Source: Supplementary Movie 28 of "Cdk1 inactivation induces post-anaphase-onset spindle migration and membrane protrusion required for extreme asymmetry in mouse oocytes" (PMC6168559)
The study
The authors film live mouse oocytes in meiosis I at 5-min intervals and use small-molecule inhibitors and a knockdown to ask how spindle behaviour, cell shape and the size of the division products are related.

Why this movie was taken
It belongs to a set in which myosin II activity was inhibited to interfere with the spindle positioning that normally comes before anaphase. This oocyte, from a B6CBAF1 female and removed from its surrounding cells, was treated with Y-27632 (50 µM, added about 2 h after germinal vesicle breakdown). Green is the spindle (SiR-Tubulin, microtubules); red is the chromosomes (H2B-RFP). The colours are maximum projections of a confocal stack (50 µm deep, 3.5 µm steps) merged with brightfield, which shows the oocyte outline. Single panel. The clock is hours:minutes, with zero set at anaphase onset as scored by the authors; it runs from -00:05 to 02:30. No scale bar is seen in the frames checked.

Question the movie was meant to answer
Under this treatment, where are the spindle and chromosomes over time, and how do the oocyte's outline and division look?

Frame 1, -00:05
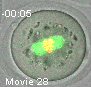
The mouse oocyte is about to segregate its homologous chromosomes in meiosis I, a division that normally yields one huge egg and one tiny polar body. Having no centrioles, it builds a barrel-shaped spindle from many microtubule-organizing centres. In untreated oocytes, the spindle assembles near the middle, and actin and myosin II help carry it, one pole leading, to the cortex before anaphase. Chromatin near the cortex then remodels the overlying actin, and the contractile ring closes around a small bud. Y-27632 inhibits ROCK, a kinase that keeps myosin II active, so the drug may impair both spindle migration and the contractility needed for cytokinesis. The experiment asks what happens to cell shape and daughter size when anaphase begins with a misplaced spindle.

Five minutes before scored anaphase, this oocyte is still in metaphase, with H2B-labelled bivalents massed at the equator of a bipolar, broad-ended spindle. The spindle has not reached the cortex: its chromosomes lie almost at the cell centre, and cytoplasm separates both poles from the membrane, although the projection hides any offset in depth. Dark granules, probably organelle clusters or vesicles, encircle the spindle. The cell outline is round and smooth inside the zona pellucida, with no bulge or furrow, so the cortex shows no visible polarity yet.

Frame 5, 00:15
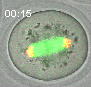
The oocyte has entered anaphase without moving its spindle to the cortex. Separase, released when the APC/C destroys securin, presumably cut the cohesin on the bivalents' arms, and the H2B-labelled homologues split into two masses. They moved apart fastest in the first 5 to 10 minutes, then slowed. Chromosomes moved poleward, from inside the spindle to its very ends, as in anaphase A, while the spindle itself lengthened by roughly a third, as in anaphase B. Microtubules between the sets first thinned to fibres, then formed a dense central spindle, probably of overlapping microtubules bundled by proteins such as PRC1 and slid apart by kinesins.

Both chromosome sets now lie about equally far from opposite cortices, so neither end is visibly marked as a future polar body. The oocyte has elongated slightly along the spindle axis. Since cytoplasm still separates the chromosomes from the membrane, direct pushing seems unlikely; the polar cortex may be relaxing, or forces may pass through the cytoplasm. No furrow is visible yet.

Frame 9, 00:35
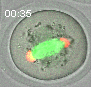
Chromosome separation has stalled and the oocyte is moving toward telophase, still with no furrow. The homologue sets rest about as far apart as at 00:15, so anaphase B elongation has probably reached its limit. The H2B masses have spread into curved plates capping the spindle. They overlap less with tubulin signal as the microtubule-rich body shortens to the region between them, probably because kinetochore and polar microtubules are disassembling while the antiparallel midzone bundles persist. No narrow midbody has formed.

The spindle has pivoted by about 8 degrees and begun to slip off centre: one homologue set has closed about a fifth of its gap to the nearest cortex, while the other set's gap is unchanged. The first sign of asymmetry is therefore a displaced spindle inside a still regular outline. The cell's modest elongation has eased slightly, suggesting that anaphase stretching was not fixed by lasting cortical remodelling.

In an untreated oocyte of the same study, whose spindle was already at the cortex, a bulge appeared within 10 minutes of anaphase onset and the furrow was pinching the spindle by 00:25 to 00:30, so this division is late. Inhibited ROCK may be leaving too little active myosin to constrict, or midzone signals such as Ect2–RhoA may be reaching the distant equatorial cortex slowly. Distance alone is a weak explanation, because two other oocytes of the study with near-central spindles furrowed over the midzone by 00:15 to 00:20, although their treatment was not checked.

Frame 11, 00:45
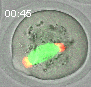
The oocyte has broken its outward symmetry after anaphase: the whole spindle is moving mainly along its axis toward one cortex, and the surface facing the leading homologue set is bulging. Both H2B masses moved the same way while their spacing hardly changed, so this is transport of the whole spindle, not more elongation. It continues the earlier slip off centre at a rising pace: about two-fifths of this interval's movement had happened by 00:40, when the outline was still smooth and nearly round, and the rest came with the bulge by 00:45. Spindle movement is therefore detectable before the bulge. In untreated oocytes too, spindles speed up after anaphase onset and this second migration is thought to raise the protrusion (PMC7341875), so the treated oocyte may be using the same machinery late and from near the centre.

The bulge holds pale, granule-free cytoplasm between slight indentations, and a gap still separates it from the chromosomes. Simple contact pushing is therefore unlikely, though the moving spindle may push cytoplasm ahead of it. Alternatively, the polar cortex has softened, perhaps through Ran-GTP from the approaching chromatin, letting cytoplasm flow in, or the opposite cortex is squeezing, since ROCK inhibition may leave some myosin II active. The indentations lie near the leading chromosomes rather than over the midzone, so they are not yet clearly a cleavage furrow.

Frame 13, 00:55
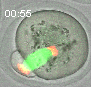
The oocyte is now extruding a polar body, rescuing an asymmetric division from a spindle that entered anaphase near the cell centre. The bulge became a sharply bounded lobe by 00:50, with the leading H2B mass only at its base; by 00:55 that set was inside, near the outer membrane. The lobe's tip therefore runs ahead of the chromosomes, so cytoplasm fills it before they arrive. Because the spindle was already moving before the surface bulged, this order does not settle whether the spindle is drawn outward by the flow or drives it by pushing cytoplasm ahead. The trailing set followed at a similar pace, with only slight shortening of the spindle, and the neighbouring surface of the main cell retracted, consistent with volume entering the lobe.

The indentations noted at 00:45 now look like the early cleavage furrow. The spindle has slid partly through it, leaving most tubulin on the egg side. The neck is still wide and the microtubules unpinched, so cytokinesis is incomplete. Furrowing despite Y-27632 suggests residual myosin II activity, perhaps through MLCK or citron kinase.

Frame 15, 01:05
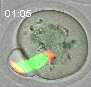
The oocyte is bringing its central spindle into line with the cleavage furrow, so the cut can fall between the two homologue sets rather than near the leading one. The spindle kept sliding outward through the neck: the leading H2B plate now lies against the polar-body cortex and the trailing set followed, with almost unchanged spacing, so this remains transport rather than renewed elongation. At 00:55 most tubulin lay on the egg side; now the boundary crosses near the middle of the spindle. Its paler tubulin in the lobe mostly reflects the clearer cytoplasm beneath; because the signal is largely saturated on both sides, it says nothing about whether microtubule density differs.

The furrow has cut in deeper on one flank, and the spindle has narrowed and rotated by about 10 degrees. Ingression may be compressing and turning it, while midzone microtubules bundle. Centralspindlin and Ect2 near the membrane could now reinforce RhoA there. The lobe is still enlarging slightly as the adjacent egg surface retracts, so the neck remains open to cytoplasm.

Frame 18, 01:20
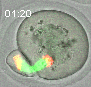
The oocyte is closing the neck of its polar body from mainly one side, and the lopsided furrow is bending the central spindle. The flank already ahead at 01:05 cut deeper, mostly in the first 5 minutes, while the opposite notch barely advanced. The neck narrowed by roughly 40%, and the tubulin bundle thinned and kinked into a V at the furrow tip. The homologue sets came slightly closer in a straight line, but the path along the bend hardly shortened, so the spindle folded rather than collapsed. This supports the furrow compressing and turning it.

The fold swung the polar-body set off the outer cortex into the lobe, leaving clear cytoplasm beyond it, so tight cortical attachment is not holding it there. The egg set drifted slightly toward the neck. Both H2B masses overlap more with tubulin, perhaps through microtubule regrowth around chromatin, although tilting in the projection could look similar. The neck remains open to microtubules, so constriction works under Y-27632 but cytokinesis is unfinished.

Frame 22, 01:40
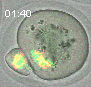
The oocyte has nearly or fully sealed off its polar body and is dismantling the central spindle. Constriction first squeezed the bundle into a thin bridge by 01:30, with the lagging opposite notch now advancing too. Tubulin in the bridge faded by 01:35 and was essentially gone by 01:40. The midzone bundles therefore probably depolymerised or were severed, but a fine membrane bridge could remain, so abscission is unproven.

Microtubules are meanwhile gathering around each chromosome set. In the egg, the H2B plate has lengthened roughly parallel to the new boundary and drifted toward it, while tubulin now extends past both ends of the plate. This strengthens the earlier case for regrowth and probably marks early meiosis II spindle assembly, as CDK1 activity rises again without an interphase. In the polar body, the chromosomes have curled around a compact tubulin core. The products remain strongly unequal in size despite the near-central anaphase onset.

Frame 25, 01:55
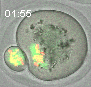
The oocyte is probably building its meiosis II spindle, while the polar body settles into a separate cell. In the egg, most chromatin has gathered into a thicker clump between two unequal tubulin-rich ends, but a thin file of chromosomes still trails along the larger end, so the H2B mass is nearly as long as at 01:40. This looks like microtubules sorting into poles while congression has barely begun, and there is no aligned metaphase plate. The whole assembly turned gradually by roughly 25 degrees as the adjoining boundary also tilted, so it stays broadly parallel to it, as mouse meiosis II spindles usually lie; it has not moved clearly closer.

The polar body lost the last tubulin wisp near its neck by 01:45 and, over the next ten minutes, drew in its pointed corner and rounded up. Cortical tension probably drives this once the furrow stops pulling. Its chromosomes and microtubules have spread from a curled mass through much of its cytoplasm, without forming a clear bipolar spindle. No tubulin bridge has returned, which favours separation, though abscission remains unproven.

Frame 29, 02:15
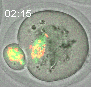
The egg's meiosis II spindle is still assembling, and its chromosomes are no better aligned than before. Since 01:55 the H2B mass has loosened into separate, presumably dyad, chromosomes. From 02:10 many form a ring-like cluster around tubulin, probably spread over the surface of the microtubule mass, as in prometaphase. One chromosome travels to the tip of the larger tubulin-rich end and another protrudes sideways. These strays probably lack stable attachment to both poles, and are being carried by pole-directed motors or the growing microtubules. The opposite end remains small and faint, so bipolarity is weak.

The assembly has swung by roughly 40 to 45 degrees, its larger end tipping inward away from the polar body, so it is no longer parallel to that boundary; uneven microtubule growth may contribute.

In the polar body, chromosomes flank a tubulin core, which from 02:05 extends a point toward the former neck. No tubulin crosses it, and both outlines are nearly stable.

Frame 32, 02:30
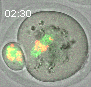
The egg has turned its meiosis II assembly into a clearly bipolar spindle and is gathering its chromosomes at the equator. The small, faint end grew into a broad tubulin mass, mostly by 02:25, so the two ends now nearly match. As it grew, the loose H2B ring closed into a thick, slightly ragged band across the middle. This order suggests that a stronger second pole let more sister kinetochores attach to opposite sides, though the kinetochores are not visible. The stray chromosome moved from the spindle tip into its tubulin-rich flank and closer to the band, so it may be starting to congress; metaphase is not complete.

The spindle has kept about the same length while narrowing slightly, so the gain is in chromosome alignment rather than in overall compaction. It turned roughly another 20 degrees, its chromosomes shifting slightly inward. It is not held parallel to the cortex. Continuing ROCK inhibition might weaken cortical anchoring, but a newly formed meiosis II spindle in an untreated oocyte of the same study also lay oblique to the polar-body boundary for at least half an hour, so this may be ordinary.

In the polar body, chromosomes split around the tubulin core, probably surrounding it rather than segregating. Both outlines are stable, so the unequal division has lasted through the movie despite the near-central anaphase onset.

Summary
A mouse oocyte normally moves its meiosis I spindle to the cortex before anaphase, so that it discards one homologue set in a small polar body. Here, under Y-27632, the spindle was still near the cell centre at -00:05. The homologues separated by 00:15 and stalled by 00:35 beside a dense central spindle, in a slightly elongated oocyte without a furrow. By 00:35 the spindle had pivoted and begun to slip off centre; it then moved mainly along its axis, still inside a nearly round outline at 00:40, and by 00:45 the cortex ahead of it bulged. The lobe filled with granule-free cytoplasm and chromosomes followed by 00:55. The spindle slid through the neck until its middle met the furrow at 01:05. Lopsided constriction folded the tubulin bundle by 01:20, and the tubulin bridge was essentially gone by 01:40. The polar body rounded up by 01:55, while the egg went directly into building a meiosis II spindle. This was loose and weakly bipolar at 02:15, then clearly bipolar at 02:30, with one stray chromosome.

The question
The movie answers this clearly for one oocyte. The spindle and chromosomes were near the centre before anaphase (-00:05), and both sets were still away from the cortex at 00:15 and 00:35, although one had started to approach it by 00:35. The spindle then moved outward after anaphase (00:40 to 01:05), leaving one set in the polar body and one in the egg. The outline was round at first, elongated modestly, then formed a one-sided bulge that furrowed into unequal products, the polar body being roughly a third of the egg's diameter (01:55, 02:30), about as in one untreated oocyte of the study. Thus central anaphase onset did not force equal division in this oocyte, probably because migration after anaphase, a normal second phase in untreated oocytes (PMC7341875), came late but still occurred. Two other oocytes of the study with near-central spindles, whose treatment was not checked, furrowed over the midzone by 00:20 and made much larger second cells. The movie only partly addresses mechanism: it has no actin or myosin signal, abscission is unproven, and projection hides depth.

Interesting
First, the spindle was moving before the surface bulged, yet the bulge then ran ahead with a cytoplasmic gap in front of the chromosomes. The spindle may push cytoplasm ahead of it, or a softened polar cortex, or squeezing from elsewhere, may drive flow that carries it. I am confident of the order and the gap, not of the cause. Tracking cytoplasmic particles, imaging F-actin and myosin II, and locally blocking Ran or actin would test it.

Second, the furrow began near the leading chromosomes, and the spindle then slid until its midzone met it. Polar chromatin may choose the initial site while midzone signals reinforce it later. The sequence is clear; the signalling is a guess. A RhoA sensor, Ect2 imaging and midzone ablation could separate these.

Third, the egg's meiosis II spindle tipped away from the polar-body boundary and kept a stray chromosome. ROCK inhibition may weaken cortical anchoring or pole organization, but normal prometaphase could explain it, since an untreated oocyte's young meiosis II spindle was also oblique. Confidence is low. Washout at different times and longer filming in three dimensions, with more untreated oocytes, would help.

